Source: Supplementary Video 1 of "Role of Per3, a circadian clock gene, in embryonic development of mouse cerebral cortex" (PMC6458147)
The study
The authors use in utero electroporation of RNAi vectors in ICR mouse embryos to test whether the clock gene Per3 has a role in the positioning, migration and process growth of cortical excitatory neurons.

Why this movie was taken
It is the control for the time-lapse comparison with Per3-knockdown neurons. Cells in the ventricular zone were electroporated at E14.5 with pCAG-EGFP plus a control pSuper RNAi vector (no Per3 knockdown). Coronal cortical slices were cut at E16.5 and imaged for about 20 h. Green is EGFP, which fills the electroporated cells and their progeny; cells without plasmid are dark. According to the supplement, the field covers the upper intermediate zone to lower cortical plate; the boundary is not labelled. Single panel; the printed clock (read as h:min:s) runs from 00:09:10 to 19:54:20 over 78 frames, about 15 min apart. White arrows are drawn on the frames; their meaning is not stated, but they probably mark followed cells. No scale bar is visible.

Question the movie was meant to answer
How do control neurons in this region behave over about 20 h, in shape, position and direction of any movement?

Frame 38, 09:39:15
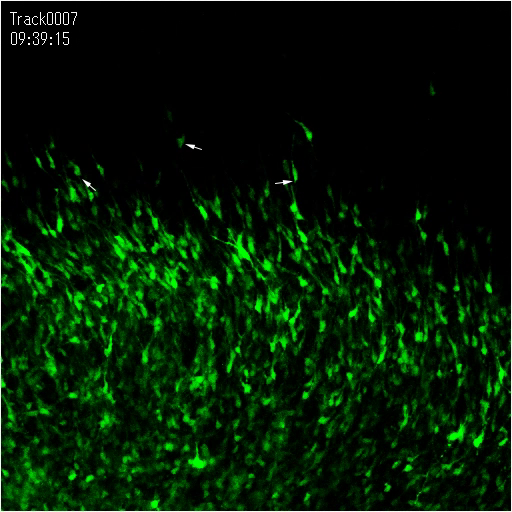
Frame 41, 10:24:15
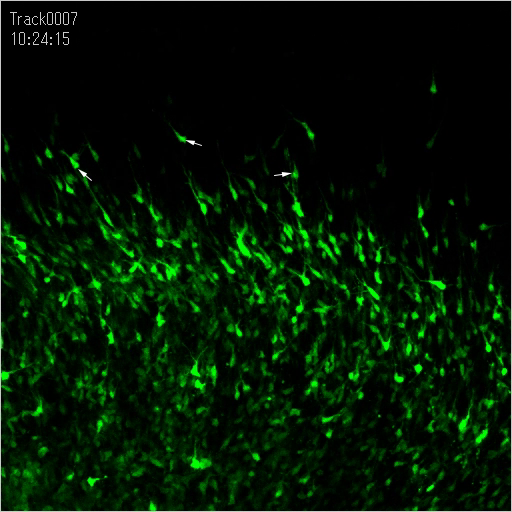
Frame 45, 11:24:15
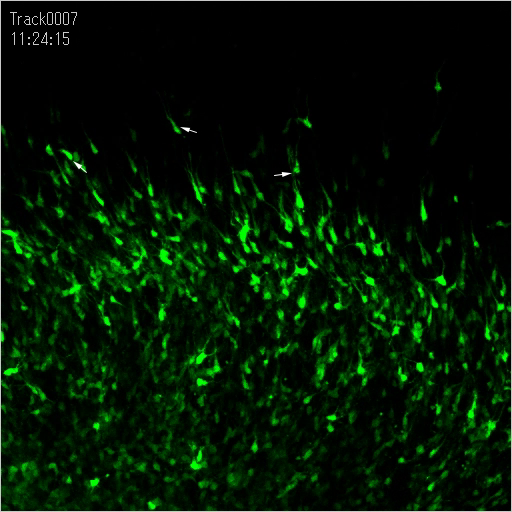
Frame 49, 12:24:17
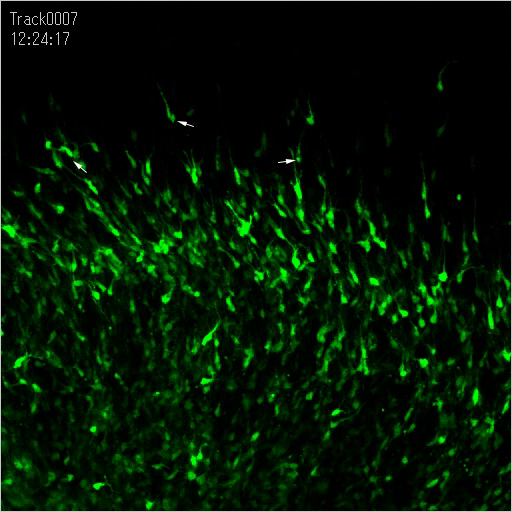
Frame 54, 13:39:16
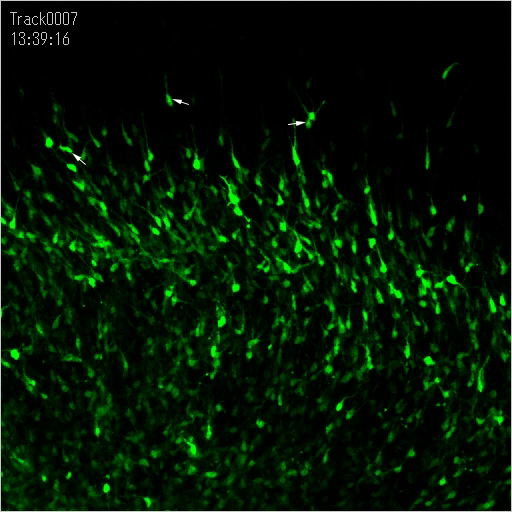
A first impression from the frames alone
Two adjacent neurons depart one after the other, take the same path and reunite as a travelling pair. Seen: the branched mass resolves into two bodies by about 10:24. The upper one forms a stout process and leaves between 11:24 and 12:24 while the lower stays put. A cell at the lower body's place is elongated and pia-ward by 12:54 and follows nearly the same line. The gap shrinks until the somata lie side by side at about 16:09, and two bodies stay together to about 18:54, changing order closely enough to confuse identity. The notes treat the polarizing cell and the later overtaking as separate events; the static body beneath is probably the later spindle. Known: newborn neurons pass through a multipolar stage and then follow radial glia. Inference: they may be sister neurons, or the leader's path or trailing process may recruit its neighbour. The delayed start and pairing after contact look more specific than two unrelated cells on one fibre.

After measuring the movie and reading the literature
Neighbouring neurons share a lane, meet briefly, separate
Two touching newborn neurons set off about two and a half hours apart, met again for about two hours and then separated; a third cell used the second one's lane first, and about a third of moving cells in the movie have a similarly close companion.

The tests that would settle cause (clonal colours, labelled glial fibres, z-stacks, ablation) cannot be run on this movie, so mechanism stays inference. This is one event.

In this control slice, newborn cortical neurons pause as multipolar cells, become bipolar and climb toward the pia. The first reader saw two neighbours leave in turn by one path and reunite as a travelling pair.

Every 15 min frame was examined. A branched mass at frames 36-40 resolves into an upper cell A and a lower cell B at 10:24. A climbs at once; B does not move beyond tissue drift until about 12:54, then climbs quickly. Their gap widens from 14 to 49 px, then shrinks to about 12 px at 15:54-16:54 and 7 px at 17:09-17:24. The delayed start and meeting are real, with about 80% confidence that the follower is B, because a dimmer cell touches it at the key step.

Three details change the story. A third cell, C, became a thin spindle and left before B; B stretched a process sideways to C's column and climbed 1-4 px from C's line, 7-17 px off A's. When A and B meet, they run on parallel tracks about 10 px apart. And they part: by frame 77 they are 24 px apart.

Such company is common: 72 of 216 moving tracks here and 17 of 44 in the knockdown movie keep a partner within 15 px for five frames. Whether that exceeds chance is unsettled. Plain sideways shifts predict more pairing than seen; shifts corrected for impossible overlap predict less, 18% against 33% seen. Real attraction between neighbours is therefore not excluded. Cells that start late have an earlier-leaving neighbour about as often as shifted positions do (9/36, 25%, against 27%; 18/49, 37%, against 29% with looser linking), though this test misses B itself. A's path is re-used no more than lines beside it.

The best-supported account (about 75%) is ordinary: crowded neurons finish the multipolar stage at different times and use common radial routes, where faster cells catch slower ones. Sister identity or adhesion (about 13%) cannot be tested in one colour. Recruitment by A is contradicted by the path data (about 3%); guidance by C rests on this single example (about 7%).

The paper reports the multipolar-to-bipolar change and plots single tracks, not this event (Fig. 2 and Supplementary Fig. 1 show fixed tissue). Heterogeneous multipolar duration and glia-guided locomotion are established. Interest is low.

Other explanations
1. Sister neurons or adhesion between neighbours causing the pairing: about 13%, raised because the overlap-corrected null shows an excess of pairing. Untestable with one colour. Against: no division seen; two bodies tentatively converge into the mass at frames 29-36; they part.
2. A recruits B by its path or trailing process: about 3%. Against: B first follows C's line, A is nearly 50 px away when B leaves, and no trailing process of A reaching B was seen.
3. C's track or trailing process guides B: about 7%. For: B's side process reaches C's column and B then runs 1-4 px from C's line. Against: a shared fibre gives the same picture; no excess of delayed starters next to earlier leavers (weak test).
4. Identity swap (follower is D or C, not B): about 20%; it can hold alongside any of the above.
5. Imaging artefact (focus, drift, gain): about 2% for frames 38-78. Focus and gain jump at frames 34 and 37, but from frame 39 brightness is steady and shifts are <=2.3 px. The 'touch' at frames 68-69 may be overlap in depth.

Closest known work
PMC4231986 (opened; nearest), review: multipolar cells move erratically, become bipolar and locomote along radial glia; multipolar duration is very heterogeneous; locomoting neurons lie within 1-2 cell diameters of their sister radial glia; it asks how sisters find each other. Same: transition, staggered timing, shared radial route. Differs: no one neuron drawing out its neighbour. What is left as new: one unlabelled example of a still cell extending sideways into a column that a neighbour has just used. The review also describes TAG1-positive axons inducing axons in multipolar cells (Namba et al. 2014, not opened).
PMC7822038 (opened), review: radial glial process as guide ('glial monorail'); my keyword search found nothing on sisters or a shared fibre.
PMC7527468 (opened), review: FLRT adhesion and repulsion set clustering of migrating neurons; perturbation-based, not a followed pair.
PMC6458147 (source, opened): the normal transition only.
PMC10939316 (not opened, abstract only): tissue-wide effects on radial migration.

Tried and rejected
Claim that pairing is not in excess of chance: withdrawn, because two nulls disagree. The first pairing test (tracks >=9 frames) could not contain A-B, since B's track there lasts 5 frames; repeated with >=5 frames, A-B is found. Delayed-starter test: no clear excess, but B is not among its hits. Drift or splicing as the cause: rejected; a faint debris speck rises only about 12 px over frames 43-55 (lost later). Recent division: not seen. Specific re-use of A's path: not found. Full automated tracking of A and B failed; their tracks are hand-seeded and centroid-refined. No conversion to micrometres. Not possible here: lineage colours, labelled fibres, z-stacks, ablation.

